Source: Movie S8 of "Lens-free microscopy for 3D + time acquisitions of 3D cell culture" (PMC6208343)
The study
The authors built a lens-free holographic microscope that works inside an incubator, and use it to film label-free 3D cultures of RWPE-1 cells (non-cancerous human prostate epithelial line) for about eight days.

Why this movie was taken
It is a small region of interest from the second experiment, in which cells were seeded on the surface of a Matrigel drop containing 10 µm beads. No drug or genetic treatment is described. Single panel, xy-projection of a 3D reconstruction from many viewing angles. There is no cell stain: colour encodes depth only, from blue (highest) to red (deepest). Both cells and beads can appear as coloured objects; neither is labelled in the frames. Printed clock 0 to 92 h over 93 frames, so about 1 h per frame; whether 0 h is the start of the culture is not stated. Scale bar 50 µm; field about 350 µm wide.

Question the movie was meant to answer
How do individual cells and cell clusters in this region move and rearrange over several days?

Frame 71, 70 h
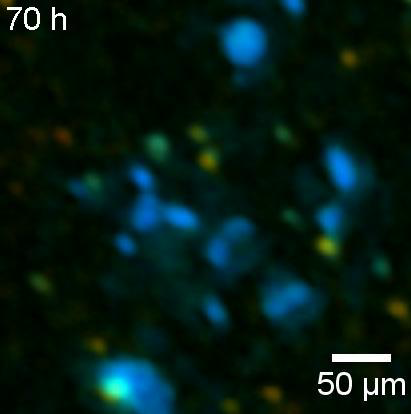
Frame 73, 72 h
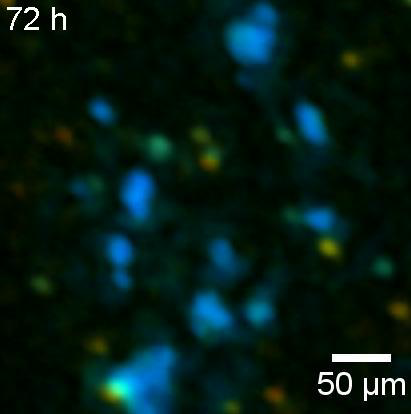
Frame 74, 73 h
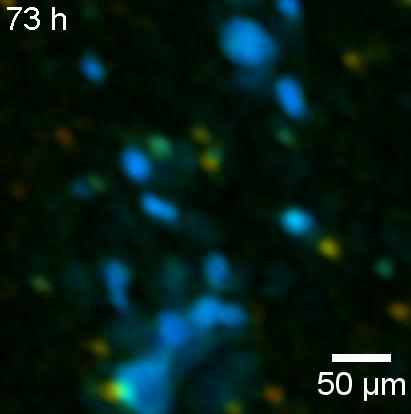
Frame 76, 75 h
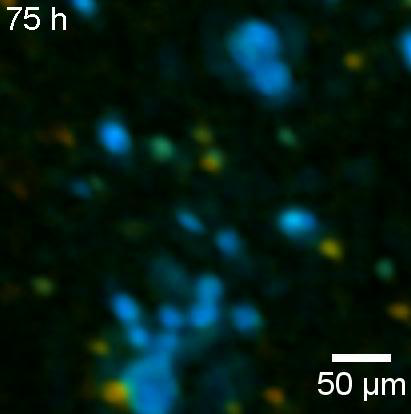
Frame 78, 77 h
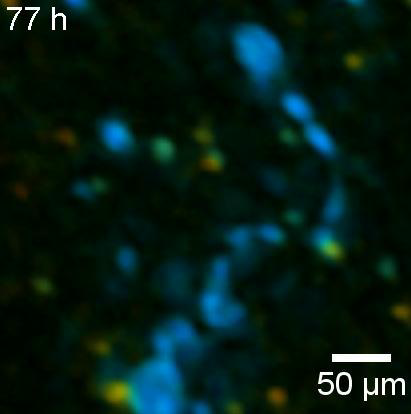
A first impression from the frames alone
The two clusters extend toward one another along a repeatedly used corridor and are nearly bridged by a single-file chain. Seen: the uppermost cluster's arm or teardrop repeatedly points toward the same side (76-77, 84, 86-89, 91 h). Cells travel the same corridor outward and back. At 91-92 h a new arm from the lower-left cluster meets a chain of about 240 µm that stops about 10 µm short of the uppermost cluster. Established knowledge: epithelial acini in collagen-containing gels can couple mechanically over long distances and become joined by cell lines. Here likely beads move only 1-3 µm, so large gel pulling is not resolved, which favours a deposited track, contact-guided following or chemical attraction. Only one pair of clusters is seen, so direction could be chance.

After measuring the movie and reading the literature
Cells reuse tracks that become bridges between clusters
Prostate cells shuttle along the same curved route until they line up into a bridge between two clusters, which the original authors already describe and show, and the clusters' arms were not found to aim at each other.

What cannot be claimed comes first. That the two clusters reach toward each other was tested and not supported. The upper cluster's arm points about 50° away from its partner, and other arms go upward. Across the parent movie S6, arms of 21 of 40 clusters lay within 90° of the nearest cluster, as chance predicts. Weak aiming remains possible, because power is modest and the positive control, arms already joining clusters, was itself weak (7 of 10). What makes cells re-use a route cannot be tested from these movies.

What is seen. From about 70 h, cells move out and back along a curved route on the right. Its occupancy rises from 19% to 69% by 90-92 h; before the final chain it is nearly three times that of the straight or mirror route, although less distinct from similarly bent routes. At 92 h a 12 to 22 µm gap remains.

The clip then ends, but S6 continues, matching at r = 0.93. The chain breaks at 93-96 h, reconnects about 97-99 h, reopens, and recloses from 103 h with weak spots; a merged junction is present by 132-150 h. Fig. 5d shows the pair joined at 100 and 105 h.

Explanation. Bridges grow on re-used routes, in 2 of 2 pairs examined, both picked by the authors from one culture. In S6, ground vacated for 3 h or 8 h was re-entered 8.5 or 4.8 times as often as matched new ground, in 19 of 19 and 16 of 17 tiles. Simulated memoryless walkers gave 0.6 to 1.5. Cells that simply reverse gave about 3 and 1.2 to 2.1, so reversal accounts for part. Contact following was not simulated. S7's own ratio was inconclusive, and one busy route was later abandoned, so routes are not permanent. Beads moved 7 to 12 µm, nearly together, fitting the gel expansion of Fig. 6; local surface strain is untested.

In print. The paper says that in this movie cells turned back, formed trains, and that their paths became branches between the two fixed clusters, and that this occurred all over the culture. The nearest outside result is path memory in epithelial cells on patterned surfaces (PMC8257581); muscle-cell branching on Matrigel-collagen is related (PMC9424768). What is left is a limited null on aiming and a re-use ratio from one culture.

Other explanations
1. Clusters attract one another and aim arms (about 10%). FOR: this pair joins; core separation falls from 304 to 263 µm (70-92 h), though the lower core is a changing mass; 30% of arms lie within 45° against 25%, p = 0.10. AGAINST: 21 of 40 clusters, mean-angle p = 0.60, closest of any cluster 35.9° against 37.6°, p = 0.25. Positive control is weak: arms already touching two clusters (12 measurements, 10 clusters) average 70° with 7 of 10 below 90°. Power with 40 independent clusters is 0.80 for 30% aimed arms but only 0.47 for 20%. Weak aiming is not excluded.
2. Intrinsic reversal or contact following without a lasting track (about 35% as the main cause of re-use; compatible with the description above). FOR: reversal alone gives raised ratios; cells follow and turn back. AGAINST: real ratios are larger than simulated reversal (a check against 37), but contact following was not simulated.
3. Local gel pulling between the clusters (about 10%). FOR: later traction is reported (Fig. 6d,e). AGAINST: bead motion here is nearly uniform and fits the published gel expansion. Most tracked beads are deeper, so surface strain is untested.
4. Chance encounter of motile cells (about 5%). AGAINST: checks.
5. Artefact: rejected. Drift is about 10 µm over 20 h, and frame differences show no repeat or splice in the event.

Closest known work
Nearest: PMC6208343 (source, opened): same region, event and conclusion. Left as new: only the arm-angle null and the re-use ratios.
PMC8257581 (opened): MDCK, Caco2 and RPE1 cells on patterned surfaces leave long-lived footprints and return to visited ground. Same principle; differs in being single cells on 1D/2D patterns, not chains between clusters on Matrigel.
PMC9424768 (opened): airway smooth muscle cells on Matrigel plus collagen migrate directionally and branch, needing actomyosin and integrin, with N-cadherin for stable joins. Same outcome type; differs in cell type, collagen and a traction explanation.
PMC3326479 (Guo 2012): could not be opened; lead only.
PMC6834294 and PMC10431708: search openings only.

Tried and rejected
First re-use test without local matching gave ratios up to 51; replaced by local matching with early static objects removed. One run returned nothing and was repeated lighter (then 36). Tip angles within the cluster radius were not used. Aiming across S6: no bias found, limited power. S4 frames viewed were after merger. Memoryless, clustered and homing walks did not reproduce the ratios; reversal reproduced part.

